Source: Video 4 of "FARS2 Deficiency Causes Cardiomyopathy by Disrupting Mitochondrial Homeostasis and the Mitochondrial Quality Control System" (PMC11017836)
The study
The authors ask what FARS2, the mitochondrial phenylalanyl-tRNA synthetase, does in the heart, using patient variants, mice, cultured rat heart muscle cells and zebrafish embryos.

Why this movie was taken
It belongs to a set of three showing embryos at 50 hours post-fertilization (hpf), injected with a control morpholino or with one of two morpholinos against fars2 (ATG or E3I3). This one is the E3I3 morpholino, meant to lower fars2 throughout the embryo. It is a single panel showing one live embryo from the side, head to the left, apparently in transmitted light; no fluorescent marker is mentioned. There is no clock or scale bar in the frames seen, and the frame interval is not given. Many frames are duplicates.

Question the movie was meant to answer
What are the body form, heartbeat and blood circulation like in an embryo given this fars2 morpholino?

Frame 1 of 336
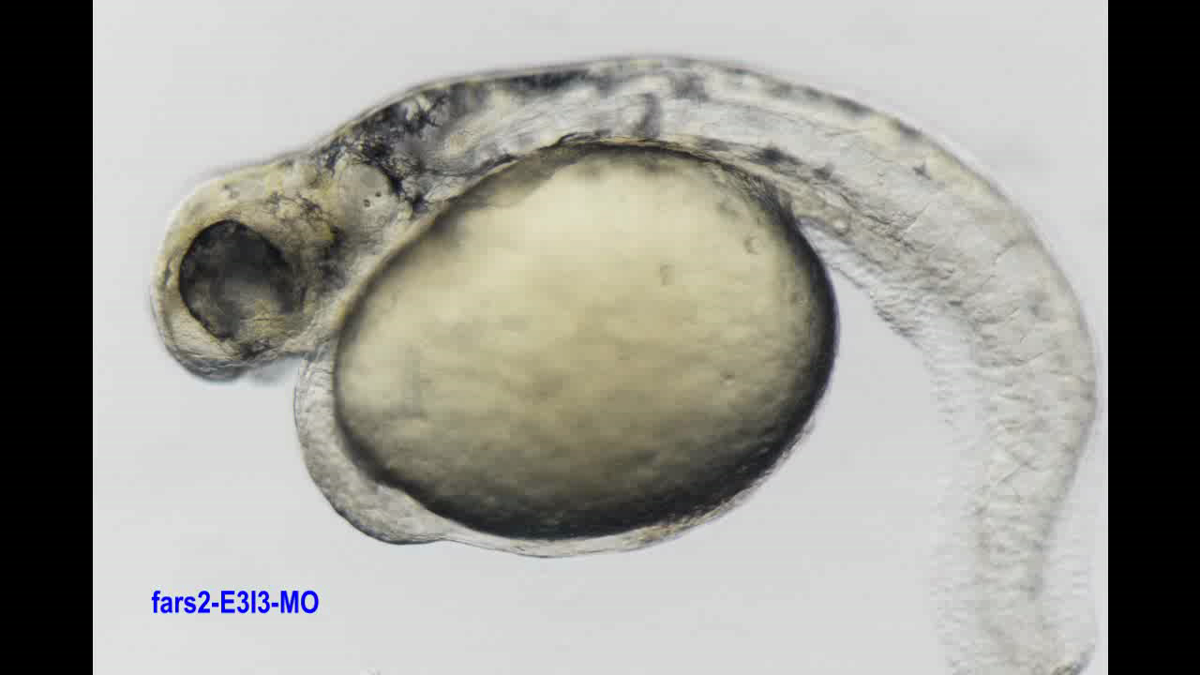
This is a live zebrafish embryo at about 50 hpf, an age when a two-chambered heart normally beats rhythmically beneath the head. Blood leaves the ventricle for the aorta, runs along the trunk, and returns through veins, including the broad common cardinal veins over the yolk. The fars2 enzyme loads phenylalanine onto mitochondrial tRNA, so losing it should impair synthesis of respiratory-chain subunits and the ATP supply for contraction. A fars2 morpholino of the same name, E3I3, was described earlier as splice-blocking (PMC8440837). Because young embryos obtain oxygen by diffusion, this one could survive even with a failing pump.

The embryo has patterned its main organs: it has a pigmented eye, an ear vesicle with two tiny otoliths, branched melanophores and a segmented trunk. Yet its form is abnormal, with a small head, a trunk bent ventrally around a bulky, rounded yolk, and little of the usual slender yolk extension. The earlier study reported the same enlarged yolk, curved trunk and delayed growth in such morphants. Fluid appears to distend the pericardial space and the front of the yolk sac, consistent with edema from poor cardiac output, though leaky vessels or faulty osmotic control could contribute. Morpholino toxicity could also explain the body shape. One still frame cannot show whether the heart beats or blood flows.

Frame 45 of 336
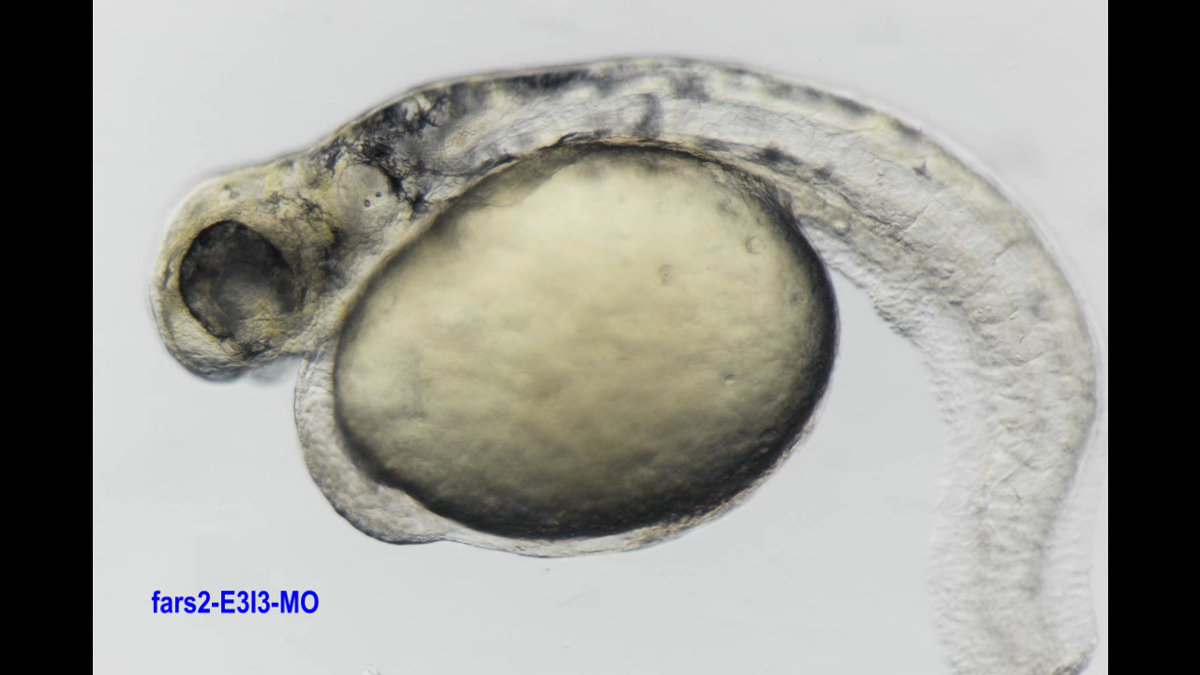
The heart contracts, weakly, for the first time that can be resolved. From about frame 39 the tissue at the top of the pericardial sac, just under the head, shifts toward the belly, and by frame 45 the movement has reached the front of the yolk, whose lower edge is nudged inward. Head and trunk do not move with it, so this is most likely a heartbeat and not a body twitch. The stroke is tiny: nothing moves enough to be noticed in passing, and no chamber can be outlined. Before it the heart rests from about frame 20, a stretch in which the control embryo of this set beats at least once. The edema itself does not visibly grow, as expected of fluid that built up over hours.

No blood flow accompanies the beat. A thin layer of grainy material lies between yolk and skin along the yolk's ventral and rear margin and stays in place. It could be red cells pooled where venous blood normally crosses the yolk, but it lacks the strong hemoglobin tint of the pool beneath the control's yolk, so cells of the yolk covering are at least as likely.

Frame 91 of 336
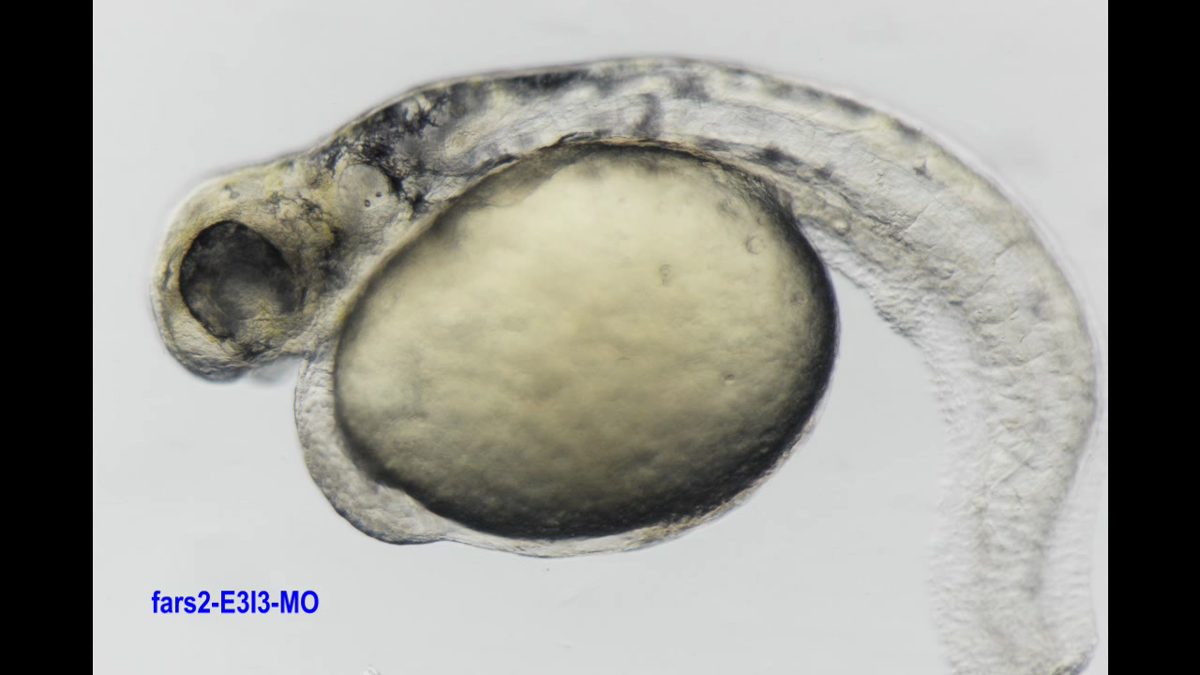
The heart finishes its weak contraction and falls silent. Until about frame 50 the top of the pericardial sac and the lower front edge of the yolk stay slightly displaced. Both then settle back over the following pictures, and no further beat appears through frame 91. In an equally long stretch the control heart contracts at least two or three times, so this heart is both weak and slow. That would fit cardiac muscle or pacemaker cells short of mitochondrial ATP. It does not show that energy failure is the cause, since a malformed heart or general morpholino toxicity could look the same.

The beat moves no blood that can be seen: no cells pass along the trunk or over the yolk, and the grainy layer along the yolk's lower margin does not shift. The trunk does not twitch either, but that says little about its muscle: embryos are commonly anaesthetised for filming, and whether this one was is not stated. The steady edema is probably fluid that built up over hours before recording, too slowly to change visibly in a short clip.

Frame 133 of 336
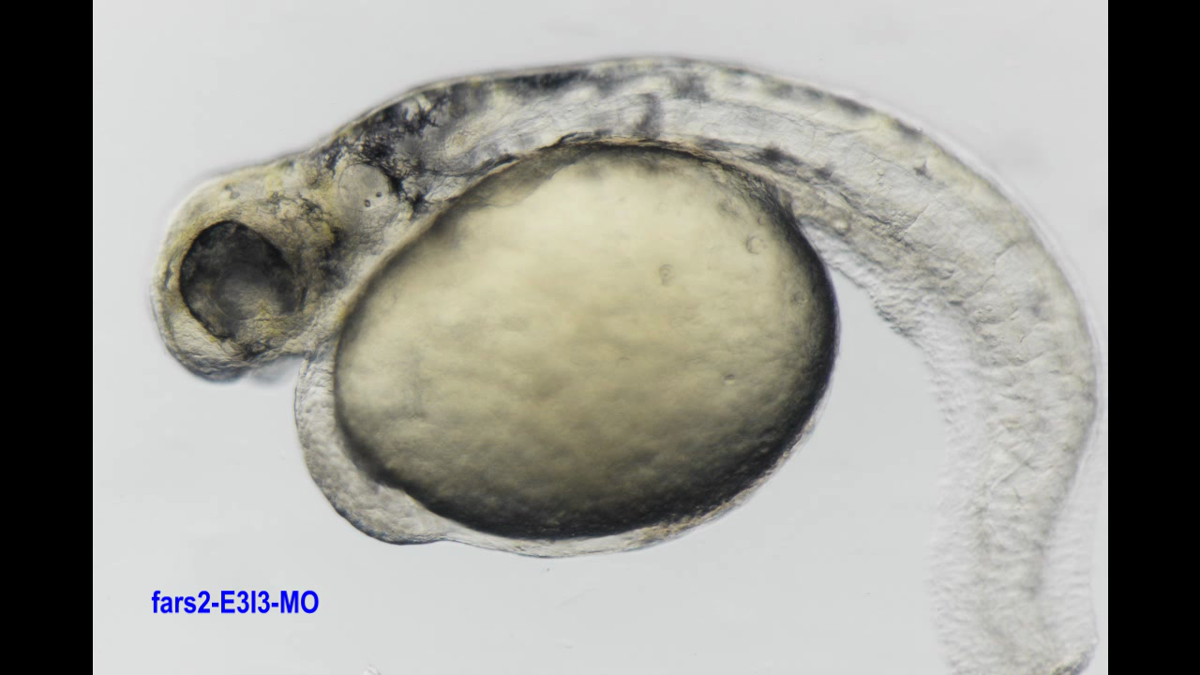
The heart stays at rest throughout this interval. The top of the pericardial sac and the yolk's front edge, which shifted together in the earlier contraction, hold still, while the control heart would have contracted about three times. The pause has now outlasted several normal cycles, so the pacemaker is firing very rarely, or its impulses are failing to produce a contraction large enough to see.

Circulation is not visible. No cells can be followed across the yolk face or along the trunk beneath the notochord, where moving blood is obvious in the control. A stream carrying very few red cells could still be missed in unlabelled transmitted light. The stillness is not death: the heart has contracted earlier, and the head and much of the trunk remain translucent, whereas dying zebrafish tissue usually turns opaque. Living tissue with little visible circulation would fit an embryo supplied largely by diffusion and yolk nutrients. These frames add no evidence on whether mitochondrial failure, abnormal heart formation or morpholino toxicity lies underneath.

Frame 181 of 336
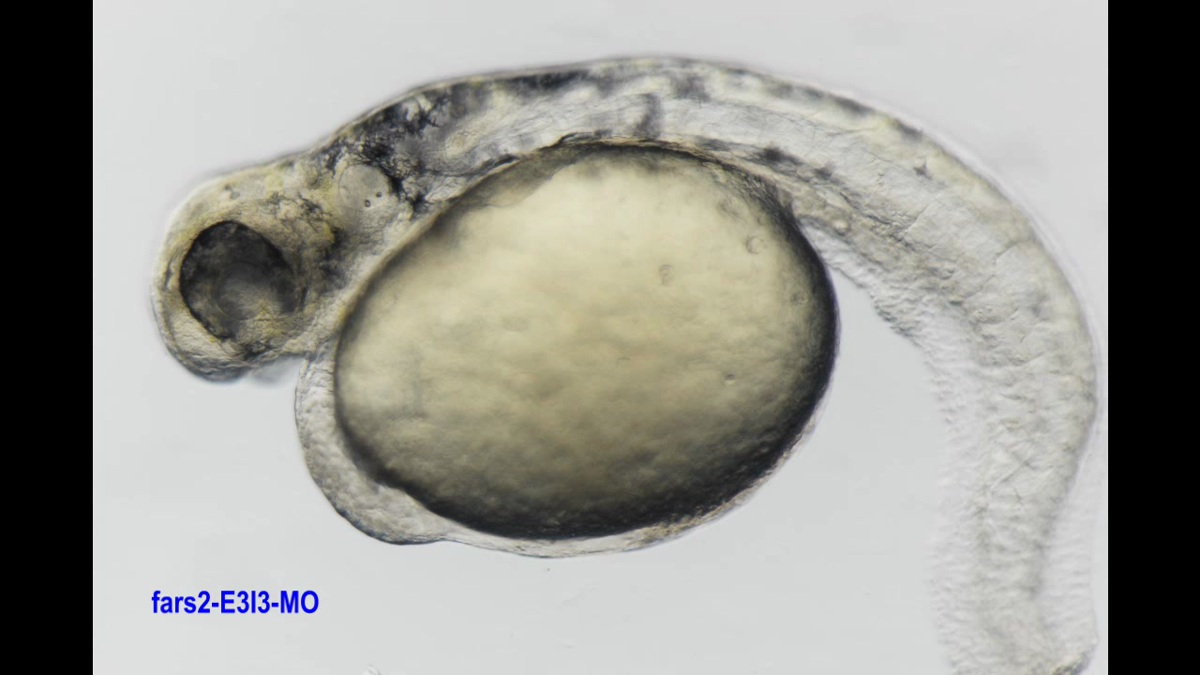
The heart contracts a second time, after a pause that would have held about eight control beats. Around frames 151 to 157 the tissue at the top of the pericardial sac is pulled toward the belly, and the front of the yolk is displaced with it, the yolk's lower edge moving inward by only about a thousandth of the yolk's length. The tissue largely recoils by about frame 163. The rest of the body stays still, so the movement comes from the heart region alone. This muscle can therefore still be excited and shorten, but it does so rarely and with little force.

The front face of the yolk is a useful place to judge venous return, because normally the common cardinal vein spreads blood across it on the way to the heart. Here no cells stream over that surface even after the beat, so little or no blood is being moved. The swollen sac is finely textured, a grain that may belong to the overlying skin or to cells inside, and no chamber can be outlined within it. These frames cannot separate a poorly formed heart from one that formed but contracts feebly.

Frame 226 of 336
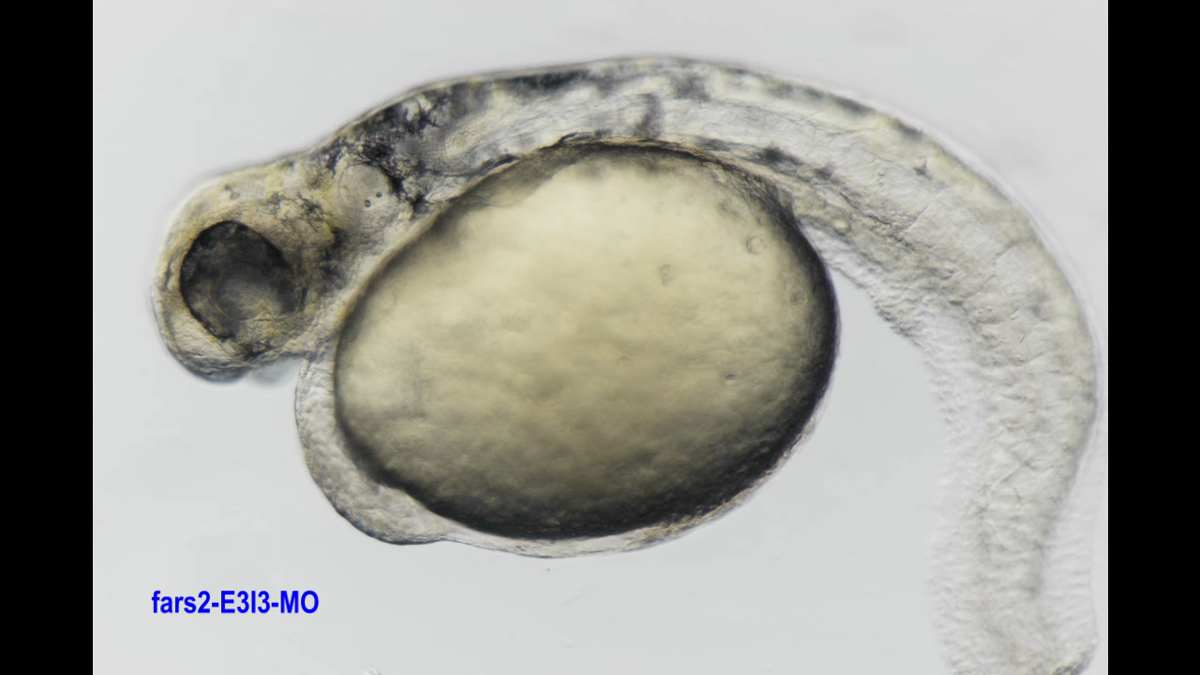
The heart contracts a third time near the end of the interval, following a shorter pause than before, one that would hold about five control beats. From about frame 220 the top of the pericardial sac is displaced strongly and the yolk edge only slightly. By frame 226 the tissue under the head is already relaxing while the lower sac is still shifted. The movement thus appears first at the head end and then farther down the sac, which could be contraction passing along the heart or simply fluid and tissue being pushed ahead of it. The unequal pauses point to an irregular rhythm as well as a slow one, as if pacing or conduction were failing.

Still no blood cells move. A faint smudge on the front of the yolk stays in one place, so it is a fixed structure, perhaps out-of-focus pigment, and not cells on their way to the heart. Impaired mitochondrial protein synthesis could starve cardiac muscle of ATP, but the abnormal body form shows that the disturbance reaches beyond the heart, so developmental delay or morpholino toxicity remains possible.

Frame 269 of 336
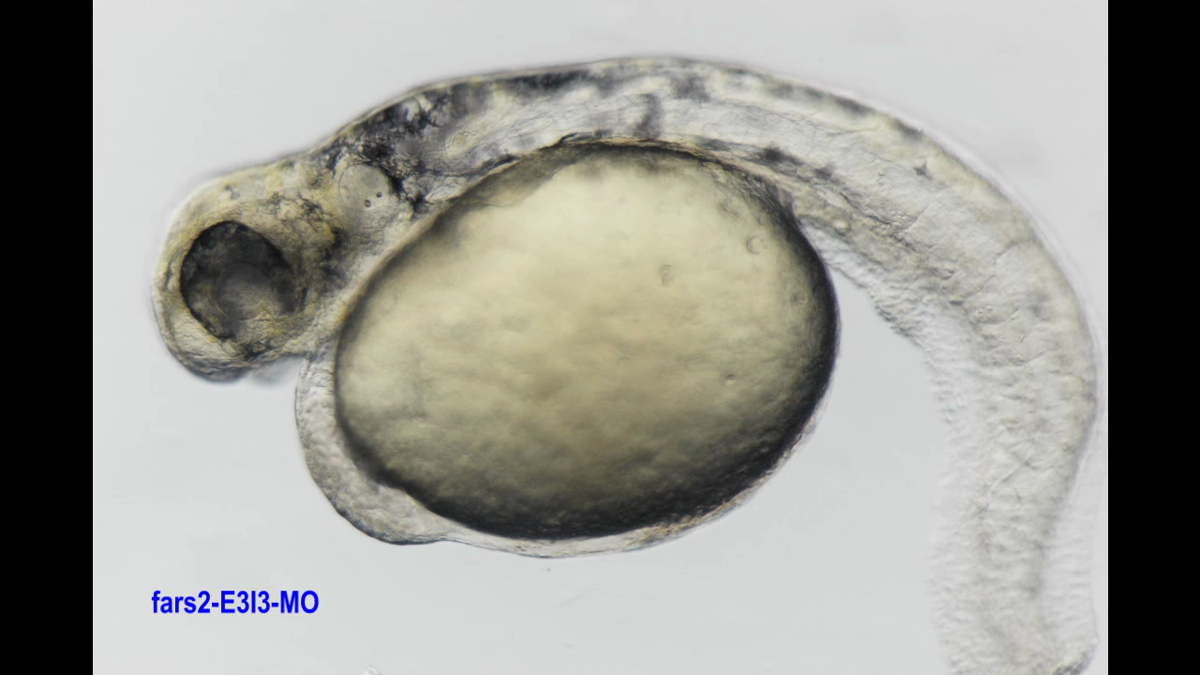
The heart relaxes from its third contraction and then rests. The lower sac and yolk edge are still slightly displaced at first, settle by about frame 245, and no new beat follows before the interval ends. A gradual return over several pictures is what slack, slowly relaxing muscle or a viscous, fluid-filled sac would give, and the sampling does not separate these.

The grainy layer along the yolk's lower margin stays in place through the beat and afterward, so if it includes red cells, they are not visibly being carried toward the heart. Stalled blood would fit a heart too weak to drive circulation, but fixed cells of the yolk covering remain an equally good reading. Whether lost mitochondrial translation, abnormal heart development or morpholino toxicity is responsible remains open.

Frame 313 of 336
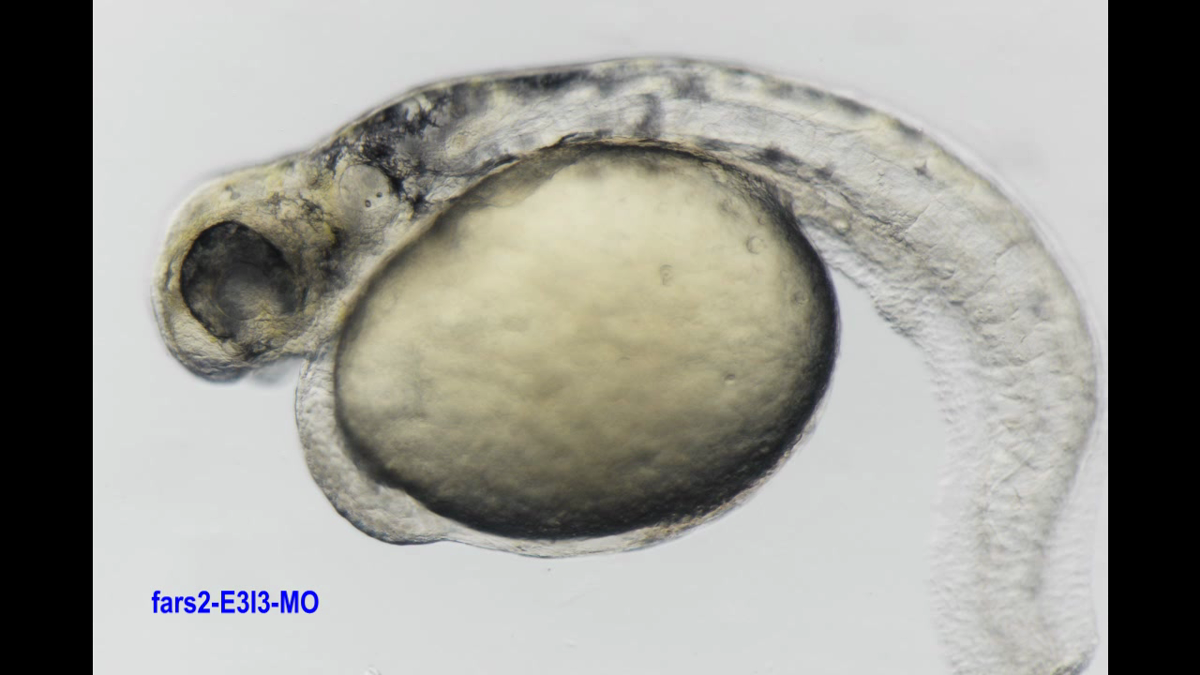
The heart contracts a fourth time. A small shift appears under the head at about frame 301, and by frames 307 to 313 the whole front of the yolk and the adjoining sac are displaced. The pause before it lies between the two earlier ones, so beats keep coming at irregular, long intervals. Again no blood cells are seen to move.

The body form suggests that development has also lagged. In normal zebrafish the ear vesicle comes to lie closer to the eye as the head straightens over the second day. Here the gap between them is slightly more than one ear length, against roughly two-thirds in the control. The eye is smaller and its pigment thinner, with the lens region still showing through, and the otoliths are tiny beside the control's. Delayed growth was reported for fars2 morphants (PMC8440837). The embryo has formed its organs but grown slowly and abnormally, which could follow from poor mitochondrial energy supply or from morpholino toxicity.

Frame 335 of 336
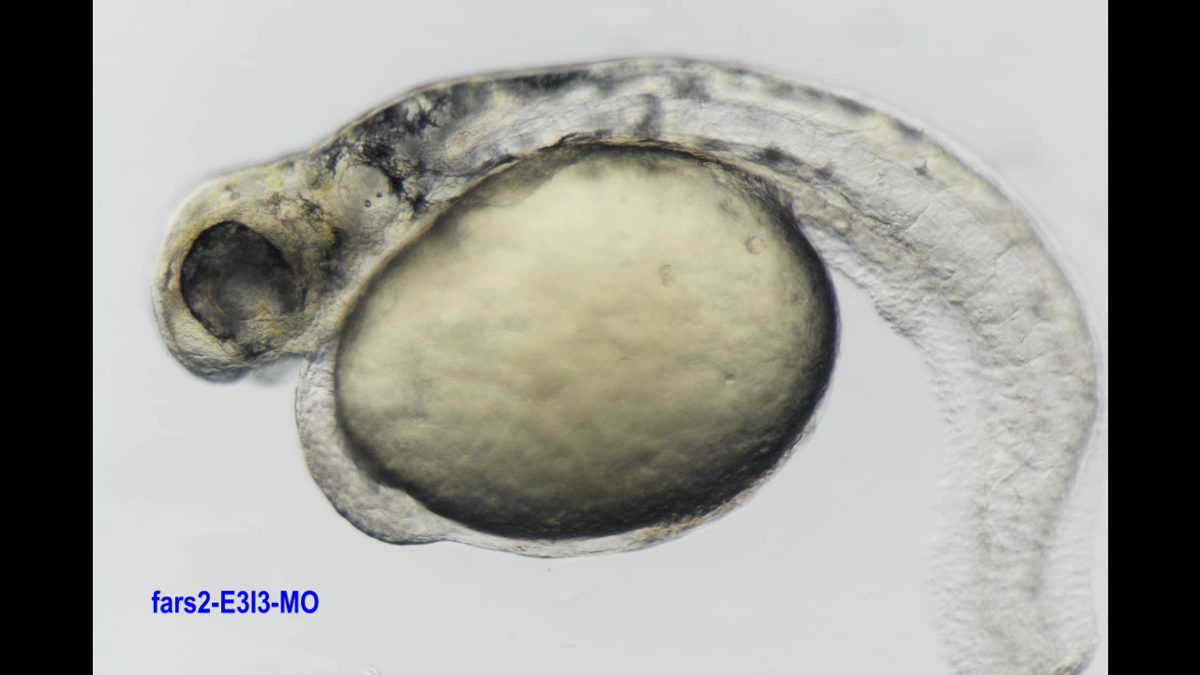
The heart relaxes from its fourth contraction and the movie ends with it at rest, and still no circulation or body twitch can be seen. The embryo therefore has a living but failing pump: an occasional, small stroke that displaces the front of the yolk slightly and moves no visible blood. That is severe slowing, not arrest, and together with the swollen pericardial region it makes poor output the likely source of the edema.

A splice-blocking morpholino spares fars2 mRNA already spliced by the mother, as well as maternal protein and mitochondria. Those stores could have carried the embryo through early patterning, with the heart among the tissues strained as they ran down. Yet the ATG-morpholino embryo of this set, in which maternal mRNA should also be blocked from translation, has much the same body form and a heart that beats more often. Maternal stores therefore do not simply set how badly the heart fails. Two different morpholinos giving the same shape argues against a chance off-target of one sequence, but not against toxicity common to both. Rescue with fars2 mRNA would be needed to tell these apart.

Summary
FARS2 charges mitochondrial tRNA with phenylalanine, a step needed to make respiratory-chain subunits. Its loss should therefore limit ATP in hard-working heart muscle. A zebrafish heart at about 50 hpf normally sends blood through the trunk and receives it back across the yolk, while the embryo still obtains most oxygen by diffusion and could survive a failing pump.

From frame 1 this embryo has an eye, an ear with two tiny otoliths, pigment cells and a segmented trunk, but also a small head, a ventrally curved trunk, a rounded yolk and a swollen pericardial region, probably edema. None of this visibly changes. The heart, however, still contracts: four small strokes appear, starting near frames 39, 151, 220 and 301, each shifting the top of the pericardial sac and the front of the yolk before they settle back. Between them the heart rests, and no blood flow or body twitch can be made out. The heart is thus very slow, irregular and weak but not stopped. Elapsed time is unknown, and mitochondrial energy failure, abnormal heart formation and morpholino toxicity remain possible causes.

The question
The movie answers the question fairly well. Body form is clear from frame 1 onward: the embryo has a small head, a curved trunk, a rounded yolk with little extension, and probable pericardial edema. The heartbeat is present but sparse, with four resolved contractions separated by pauses of about 112, 69 and 81 frames. Each distinct picture is held for about six frames. The control heart, filmed with the same picture timing, beats at least once every 2.3 pictures, or about 23 times in a clip this long, and the ATG morphant about every 3 pictures. The rate in beats per minute cannot be given because the true interval is unknown. Circulation is not detectable: the control shows moving blood in the trunk vessels, in the head and over the yolk, the ATG morphant shows sparse moving cells, and this embryo shows none, though a nearly cell-free stream could be missed. One embryo cannot show that losing fars2 is the cause.

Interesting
The contractions are irregular, and in at least two of the four the movement begins under the head one picture before it is full at the front of the yolk. The pacemaker may fire rarely, or many impulses may fail to spread; slow passage along the heart is possible but passive pushing could look alike. Confidence that the beats are real is high, and in the mechanism low. High-speed imaging of a heart-muscle calcium reporter would decide.

The ATG morphant has nearly the same body shape while its heart beats far more often. The body defects therefore probably do not follow simply from how badly the pump fails, and may be an independent effect of lost mitochondrial translation or of toxicity. Morpholinos can trigger p53-dependent cell death (PMC1877875), which could also give the small head. Confidence is moderate, with one embryo of each. Rescue with fars2 mRNA, p53-deficient embryos and a fars2 mutant would test it.

The yolk is rounded and nearly lacks its extension. In normal embryos the extension forms before circulation starts, and it can be lost without a heart defect, as after rbp4 knockdown (PMC2198918), so this defect may precede heart failure. Confidence is moderate, since later swelling could reshape the yolk. Filming from 16 to 30 hpf would test it.

A grainy layer lies along the yolk's lower margin and stays put even when the heart contracts. It could be pooled red cells or cells of the yolk covering; it lacks the strong hemoglobin tint of the control's blood pool. Confidence in either is low. A gata1 reporter or hemoglobin stain would decide.

